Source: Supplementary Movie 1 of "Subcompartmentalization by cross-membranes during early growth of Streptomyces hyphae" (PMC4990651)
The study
The authors examine how young vegetative hyphae of the filamentous bacterium Streptomyces coelicolor are organised internally, using fluorescent stains, electron microscopy, protoplast counts and live imaging of the cell-division protein FtsZ.

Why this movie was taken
To follow FtsZ in living hyphae soon after spore germination. The strain is FM145, a low-autofluorescence derivative of M145, carrying a plasmid that expresses FtsZ-eGFP (green). FtsZ is a tubulin-like protein that can polymerise into a ring, the Z-ring. Spores were first incubated on solid GYM medium for 6 h, then a piece was inverted into an imaging dish and filmed by confocal microscopy at 30 °C. Each frame appears to have three panels of the same field: green fluorescence (left), transmitted light (middle) and overlay (right); no labels confirm this. The methods give one image every 45 min for 15 h. No clock or scale bar is printed; some frames in the file are repeats.

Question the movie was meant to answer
Where and when does FtsZ-eGFP appear in the hyphae during early growth, and how does its distribution change over time?

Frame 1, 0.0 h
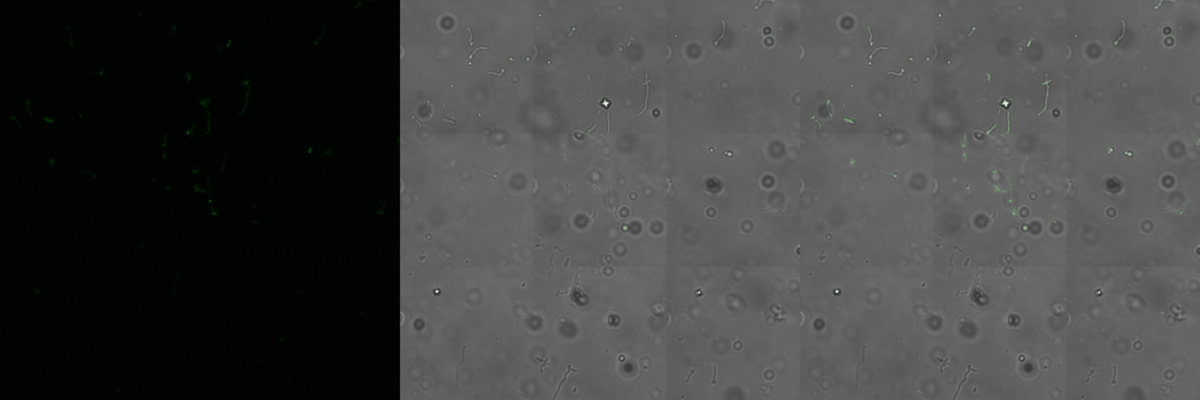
Germinated spores of Streptomyces coelicolor are becoming young hyphae here, about 6 h after plating. In this genus, a germ tube is known to lengthen by inserting new wall at its tip, where DivIVA organises growth, and later branches through new tips along its sides. Chromosomes replicate without a cell split each time, and peptidoglycan cross-walls are sparse. Other work also describes young hyphae as highly compartmentalised by septa without detectable peptidoglycan (PMC9823044). FtsZ polymerises beneath the membrane into a Z-ring that recruits the cross-wall machinery. Vegetative hyphae can grow without FtsZ, so its localisation reports on compartmentation rather than elongation. The movie asks where and when FtsZ-eGFP assembles as these hyphae mature.

At this point the germlings are sparse and separate, mostly short threads, a few longer and bent or branched. They already contain FtsZ-eGFP, but it is faint and spread unevenly along them, which suggests a largely unassembled pool. A few compact foci stand out, some at the end or bend of a thread and one partway along. These could be early Z-rings, but they could also be the thicker spore body or hyphae rising through focus. No regular ladder of rings is visible, and a focus alone does not prove that a septum has formed.

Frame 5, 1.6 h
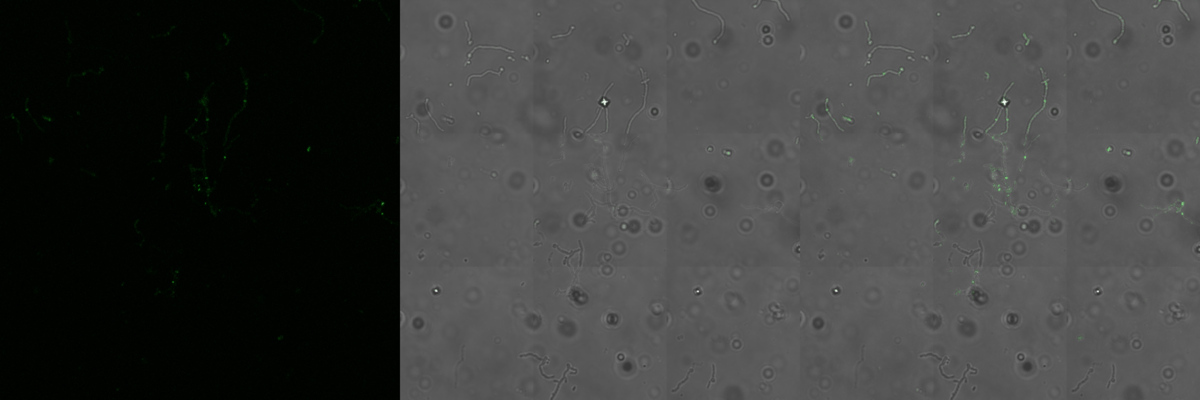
The young hyphae are extending while more of their FtsZ-eGFP gathers at discrete sites, probably because subunits are polymerising into Z-rings. The threads are clearly longer, and some have put out new arms, consistent with tip extension and branching. At 0.8 h one long hypha had a single compact band near its older end; by 1.6 h it carries several foci, and a neighbouring pair of hyphae has gained one each. The foci mostly sit behind the extending ends, with faint signal between them, so assembly favours established regions over the newest tips.

The bright bands at 0.8 h do not clearly persist in place: by 1.6 h, dimmer or displaced foci occupy those stretches. FtsZ assemblies may therefore turn over within one 45-min interval, although focus shifts could contribute, and a vanished band could mean either a completed septum or an abandoned ring. One isolated bright body stays compact without growing, so its signal is probably not a Z-ring.

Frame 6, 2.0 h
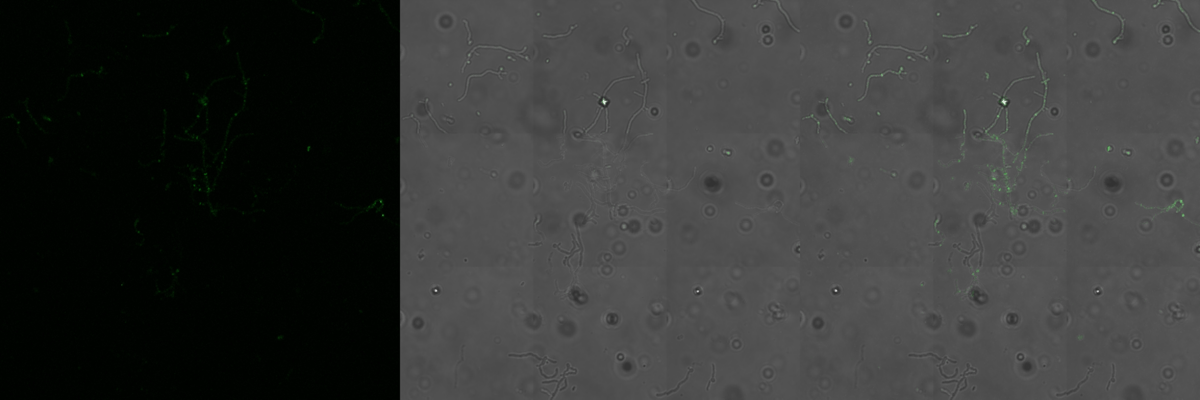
The hyphae keep growing at their tips and put out more side arms, and FtsZ-eGFP now extends through this growing network as many small foci rather than a few bright ones. In the central cluster, existing arms have lengthened, a hypha now reaches down into the crowded part, and a faint side thread carries a focus of its own. Probably FtsZ is being supplied as cytoplasm expands, and it nucleates at many sites along each filament.

Individual assemblies differ in lifetime. Where one hypha had a single bright focus, two dimmer ones now flank that position. The older wall behind a tip is not thought to elongate, so growth is unlikely to have carried them there; disassembly and reassembly nearby is more likely, though a focus shift could contribute. Several foci in the cluster remain at or near their former places, so the earlier suggestion of turnover within one interval applies to some assemblies only. The stable ones are the better septum candidates, but no cross-wall is resolved.

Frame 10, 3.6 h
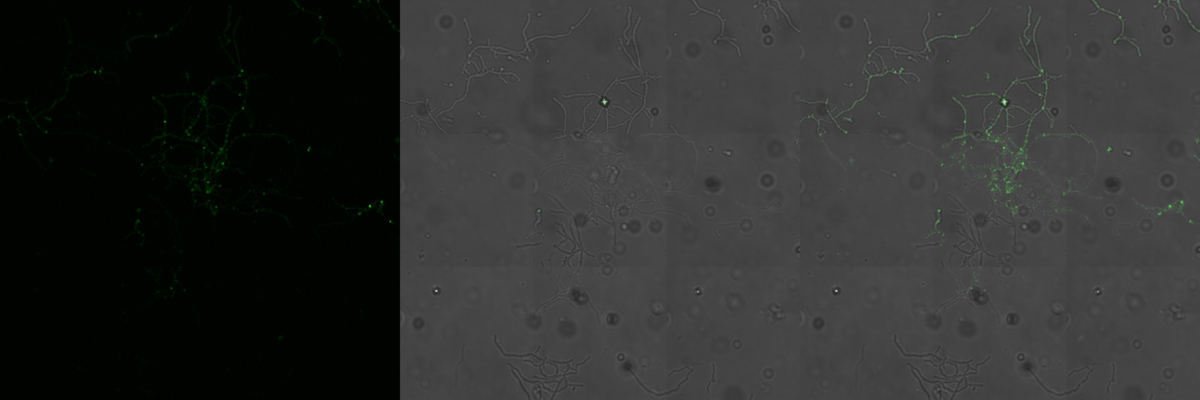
The mycelium is now growing mainly by multiplying tips, and FtsZ-eGFP assembles in the new arms soon after they form. One arm in the central cluster was only a stub at 2.0 h; it lengthened with faint, mostly diffuse signal by 2.8 h, then gained a focus near its base by 3.6 h while still extending. This supports assembly lagging behind the tip, probably once enough cytoplasm and DNA lie behind it.

On the older hyphae, several foci hold the same position from 2.8 to 3.6 h, including one on the long hypha beside an emerging side branch. These could be Z-rings building cross-walls, whereas a bright focus on a lower germling fades over the same interval, so turnover remains mixed. Spacing is still irregular, unlike the ladders known from sporulating hyphae.

The lowest germlings branch vigorously but show almost no FtsZ-eGFP. In transmitted light they appear dark, whereas the fluorescent upper hyphae appear bright, so they probably lie at another depth, outside the confocal slice. Their darkness says little about how much FtsZ they make.

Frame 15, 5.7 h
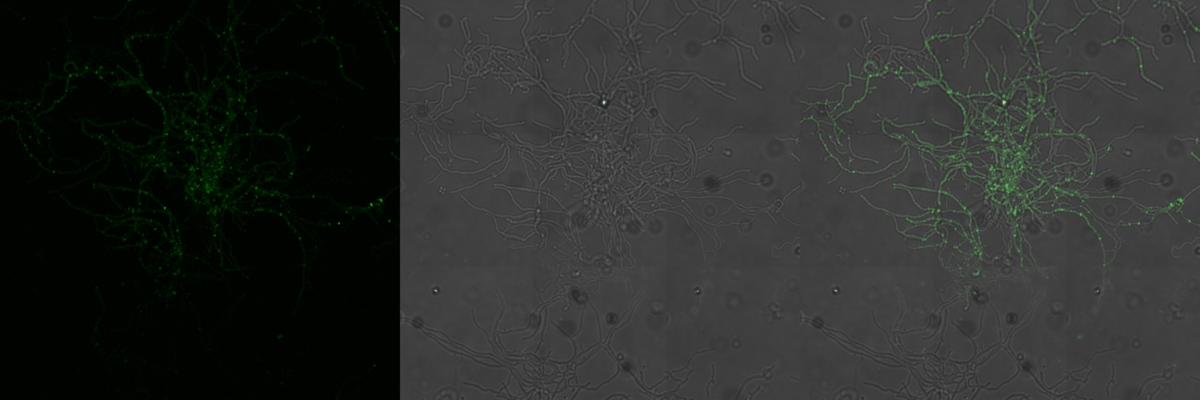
The hyphae have become an interlaced young mycelium, adding FtsZ assemblies as tip growth and branching create new length; the number of distinct foci more than doubles between 3.6 and 5.7 h. One arm arching from the central cluster had a focus on its inner stretch at 3.6 h. As it lengthened and curved, the brightest focus lay farther out in each image, and by 5.7 h foci sat at the bend and beyond. The earlier positions did not keep their foci, so this arm shows assemblies forming and dissolving, or one assembly moving outward, rather than rings laid down and left behind. The arm below it does hold a focus at one site from 2.8 h, so lasting and short-lived assemblies coexist in new growth.

The crowded centre carries the most foci, but overlapping hyphae prevent a count per length. The outer arms keep faint, continuous signal between well-separated foci, so much FtsZ probably remains unassembled. Spacing stays irregular, without sporulation ladders; cross-walls remain unresolved.

The lowest germlings spread widely with only a trace of FtsZ-eGFP. They still appear dark in transmitted light, as hyphae outside the confocal slice would.

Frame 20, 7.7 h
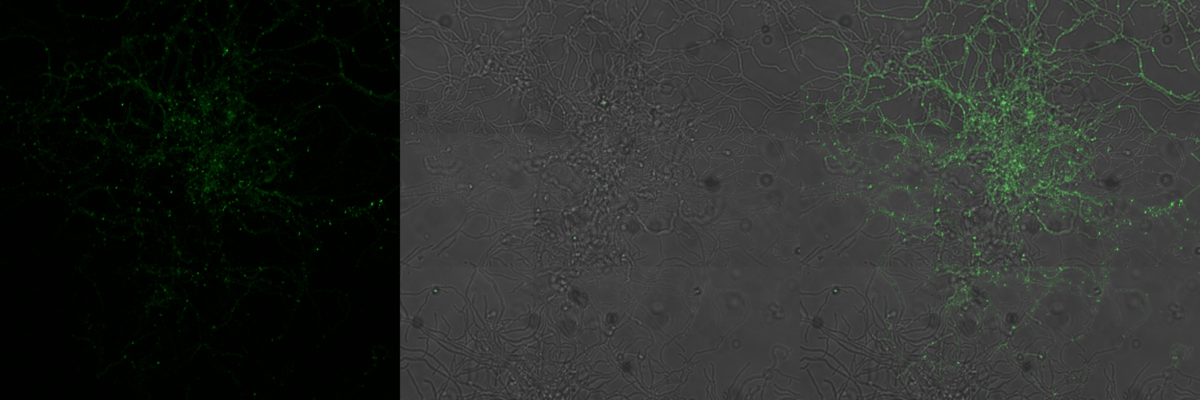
The colony is filling in its interior, and some FtsZ assemblies now look durable while most still turn over. New hyphae occupy gaps among the central arms, probably by continued branching. Extension is uneven: one side arm left of the centre lengthens until 6.1 h, then its end holds position with a bright focus, so its tip may have stalled or turned out of the plane.

Below that arm, one focus keeps its position from 5.7 to 7.7 h. Across the field, only about a quarter of the foci present at 5.7 h can be followed at the same site to 7.7 h. Stable rings at cross-walls would fit the lasting minority. On the left, signal between foci fades, but those hyphae also blur in transmitted light, so defocus may hide diffuse signal first.

Discrete foci appear among the lower hyphae too. Their signal rises abruptly at 6.1 h as their transmitted-light contrast weakens, so focus probably reached existing assemblies.

A separate growth has joined the mycelium at its left margin: a pair of round bodies at 4.1 h becomes about five at 5.7 h and several dozen by 7.7 h. They multiply as separate cells without FtsZ-eGFP, so they are probably contaminating cocci rather than Streptomyces spores.

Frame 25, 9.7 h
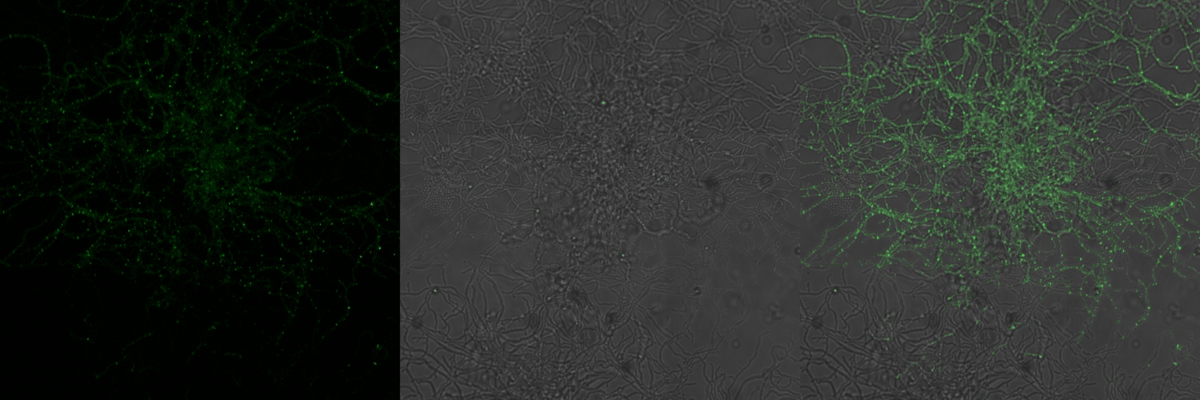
The mycelium is acquiring a fringe of new hyphae, and its FtsZ assemblies are becoming longer-lived. More than half of the foci at 8.9 h are still in place at 9.7 h, compared with about four in ten between images before 7 h. Probably more rings are now committed to septation, or slower growth disturbs them less.

Below and left of the centre, arms turn from barely visible threads at 8.1 h to beaded hyphae by 9.7 h. Transmitted light already shows much of their length at 7.7 h, out of focus, so this brightening is partly the focal plane reaching them. A neighbouring thread does grow: its tip advances at each image with faint, mostly diffuse signal, and its clearest focus at 8.9 h lies well behind the end. Assembly behind the tip therefore holds there too.

Older hyphae, including a small loop, keep their positions, as expected if only tips elongate. Some very bright foci beside the central gap vanish or shift between frames, while dimmer ones recur.

Diffuse signal is visible again between foci, so the earlier fading was more likely defocus than a shrinking pool. The lowest hyphae have strong transmitted-light outlines yet are nearly dark, as expected if they lie outside the thin fluorescence slice. The cocci at the left margin now form a sheet of well over a hundred cells.

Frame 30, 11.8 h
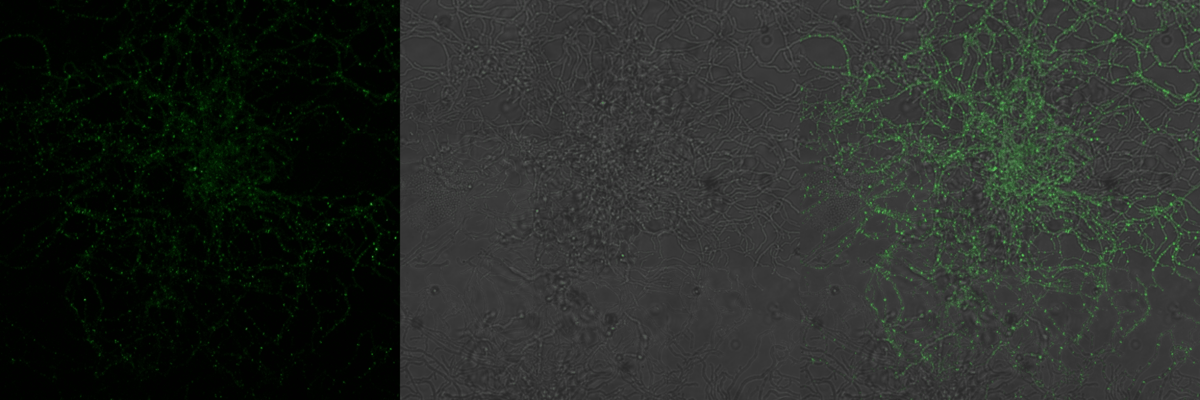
The established mycelium changes little in outline, and its FtsZ-eGFP assemblies reach their greatest number and become largely stable. About seven in ten foci are found at the same site in the next image, up from about four in ten in the first 7 h. This fits rings held at lasting or forming septa, with subunits possibly exchanging, although slower hyphal growth also makes sites easier to follow. Left of the centre, a short, closely spaced row of foci recurs throughout; it may be several overlapping hyphae, and it is too isolated to indicate sporulation. At the edge of the dense core, two adjoining bright spots grow into the brightest object there, too irregular to be called a single Z-ring.

By 11.8 h a few assemblies in the upper right and beside the left row have stretched along the hyphal axis into short rods. FtsZ may be starting to bundle lengthwise there instead of across the hypha.

Among the lower hyphae, beaded FtsZ-eGFP appears abruptly between 10.1 and 10.9 h, then many foci hold position to 11.8 h. Transmitted-light contrast drops there at the same step, so a focal change probably revealed existing assemblies. By 11.8 h, a similar contrast change accompanies fading between foci on the left, so that fading need not mean depletion of unassembled FtsZ.

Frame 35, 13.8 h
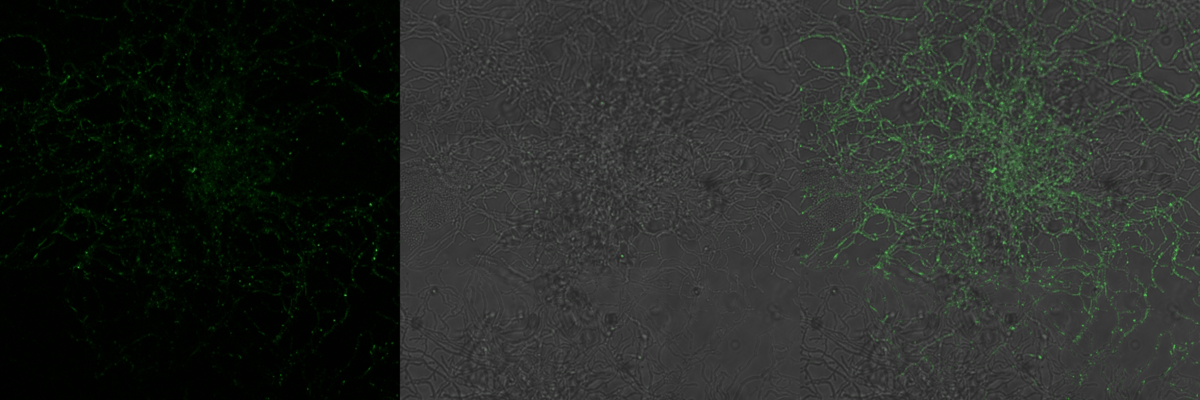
FtsZ-eGFP is being reorganised within hyphae whose outlines barely change: some assemblies have lengthened from round foci into rods and short strands lying along the hyphae. In the upper right, rods present at 12.2 h are longer and smoother at 13.8 h and keep their places. Left of the core, the closely spaced row of foci gives way to strands running along several converging hyphae, and arms nearby carry separate dashes with dark gaps between them. By 13.8 h about one in five assemblies is elongated, against one in seven before. The rods point in all directions and follow the hyphae while round foci remain beside them, so stage motion does not explain them.

Lengthwise FtsZ filaments are a plausible reading. In sporulating aerial hyphae of this strain, irregular FtsZ patches and filaments come before ladders of rings (PMC2625393), but whether these vegetative hyphae are entering such a programme is a guess; bundling under starvation or excess FtsZ would look similar. The bright object at the core's edge also spreads into an irregular patch, more like a cluster or aggregate than a ring.

The lower hyphae lose many foci by 13.0 h, when transmitted light reveals tightly packed, nearly parallel threads. Growth has evidently filled this area more than fluorescence suggests, but the shift in focus prevents reading the loss as FtsZ disassembly. The cocci on the left keep spreading.

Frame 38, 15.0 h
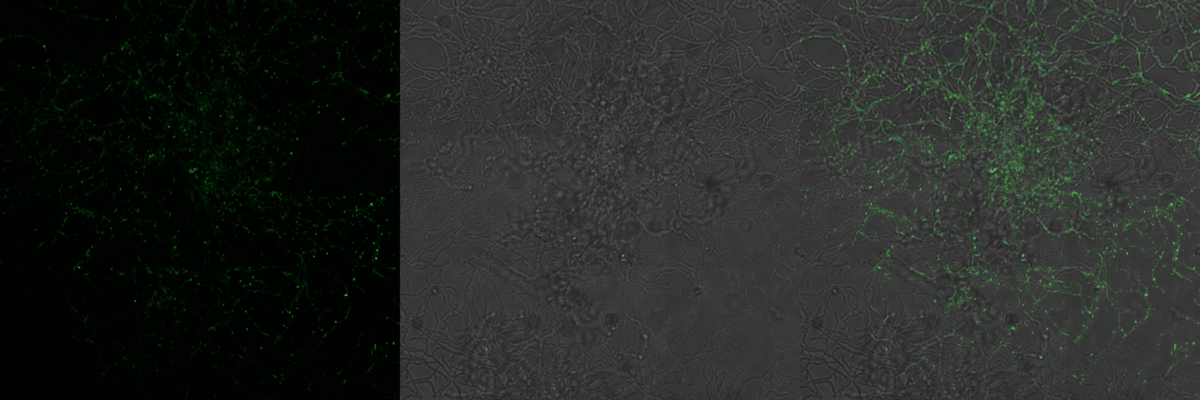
The mycelium ends the movie with its architecture unchanged but its FtsZ-eGFP in a different form: round foci now share the hyphae with rods and longer strands lying along the axis. On the upper left, stretches that were evenly lit and beaded at 10.1 h are now dashes and one long curved strand, and in the upper right the rods seen earlier remain in place. Regularly spaced ladders do not spread through the hyphae, so this is not recognisable sporulation septation. It could be a developmental change, a stress response or aggregation, and the movie cannot tell these apart.

Most compact foci are nevertheless still where they were one image before, and about four in ten of those present at 10.1 h can be followed to 15.0 h. These are the best candidates for lasting Z-rings or cross-walls, although no septal membrane is visible.

Signal between assemblies has weakened even in upper hyphae that keep strong transmitted-light contrast, by roughly a third since 9.7 h. The unassembled pool may be shrinking as FtsZ collects into foci and rods, but a bright body that never grew dims about as much, so photobleaching or focus may account for it. Below the core, foci dim at 14.2 h and more are visible at 15.0 h, more simply explained by a shifting focal plane than by synchronized assembly. By now the cocci cover much of the left margin, so nutrients there may be shared with a contaminant.

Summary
Streptomyces hyphae elongate at their tips and branch, and FtsZ rings are known to direct their cross-walls. At 0 h, about 6 h after plating, sparse germlings carry faint, uneven FtsZ-eGFP with a few compact foci. By 1.6–2.0 h the hyphae have lengthened and branched, and small foci are spread along them. From 2.8 to 5.7 h new arms extend and acquire foci, many of which vanish or reappear elsewhere by the next image. By 7.7 h the germlings have merged into an interlaced mycelium with a dense core. Foci increase from about 30 to more than 600 by 11.8 h, partly because more hyphae enter the focal plane. They also become steadier: about four in ten recur at the same site between images before 7 h, and about seven in ten after 10 h, when the outline changes little. From about 11.8 h some assemblies lengthen into rods and strands along the hyphae, which persist to 15.0 h. No sporulation ladder spreads. A microcolony of non-fluorescent round cells, probably contaminating cocci, multiplies at the left margin from 4.1 h.

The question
The movie answers this partly. FtsZ-eGFP is present from the first frame, both diffusely and in occasional foci (0.0 h). Foci multiply as the network grows (2.0, 5.7, 7.7 h), occur along older hyphae and in new arms (2.8–5.7 h), and change from mostly short-lived to mostly persistent (after about 9–10 h). Later some take a lengthwise form (11.8–15.0 h). Location and broad timing are therefore fairly clear. Fine dynamics are not: 45-min intervals miss fast turnover, the focal plane shifts differently across the field, and crowding prevents counts per length. Hyphae of the lower field look dark through much of the movie, probably because they lie outside the confocal slice. Rings cannot be distinguished from other clusters, and without a membrane or wall marker no focus can be shown to produce a septum.

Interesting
1. Foci become longer-lived. About 26% of those at 5.7 h could be followed for 2 h, but about 43% of those at 10.1 h were followed for nearly 5 h. More rings may be committed to septa, or slower growth may leave them undisturbed. Confidence is high for the change and low for its cause. Faster z-stacks with a membrane dye, plus FRAP, would test this. The dye matters because S. coelicolor lacking FtsZ still forms cross-membranes, though fewer than wild type (PMC4909990).

2. FtsZ-eGFP reorganises into rods and strands along the hyphae from about 11.8 h, while hyphal outlines stay the same. Patches and filaments of irregular length precede ladders in sporulating aerial hyphae (PMC2625393), so this may be a developmental step; aggregation of the plasmid-borne fusion, starvation or competition with the contaminant could also cause it. Confidence is high that the shape changes and low on why. A clean culture with a chromosomal fusion, followed longer, would decide.

3. Assembly may lag behind extending tips, as in two arms at 2.0–3.6 h and 8.1–8.9 h. FtsZ may be excluded near tips, or rings may need a minimum length of cytoplasm and DNA. Confidence is low: a comparison of many growing tips showed no consistent gap. Tracking DivIVA, DNA and FtsZ in isolated hyphae would separate these.

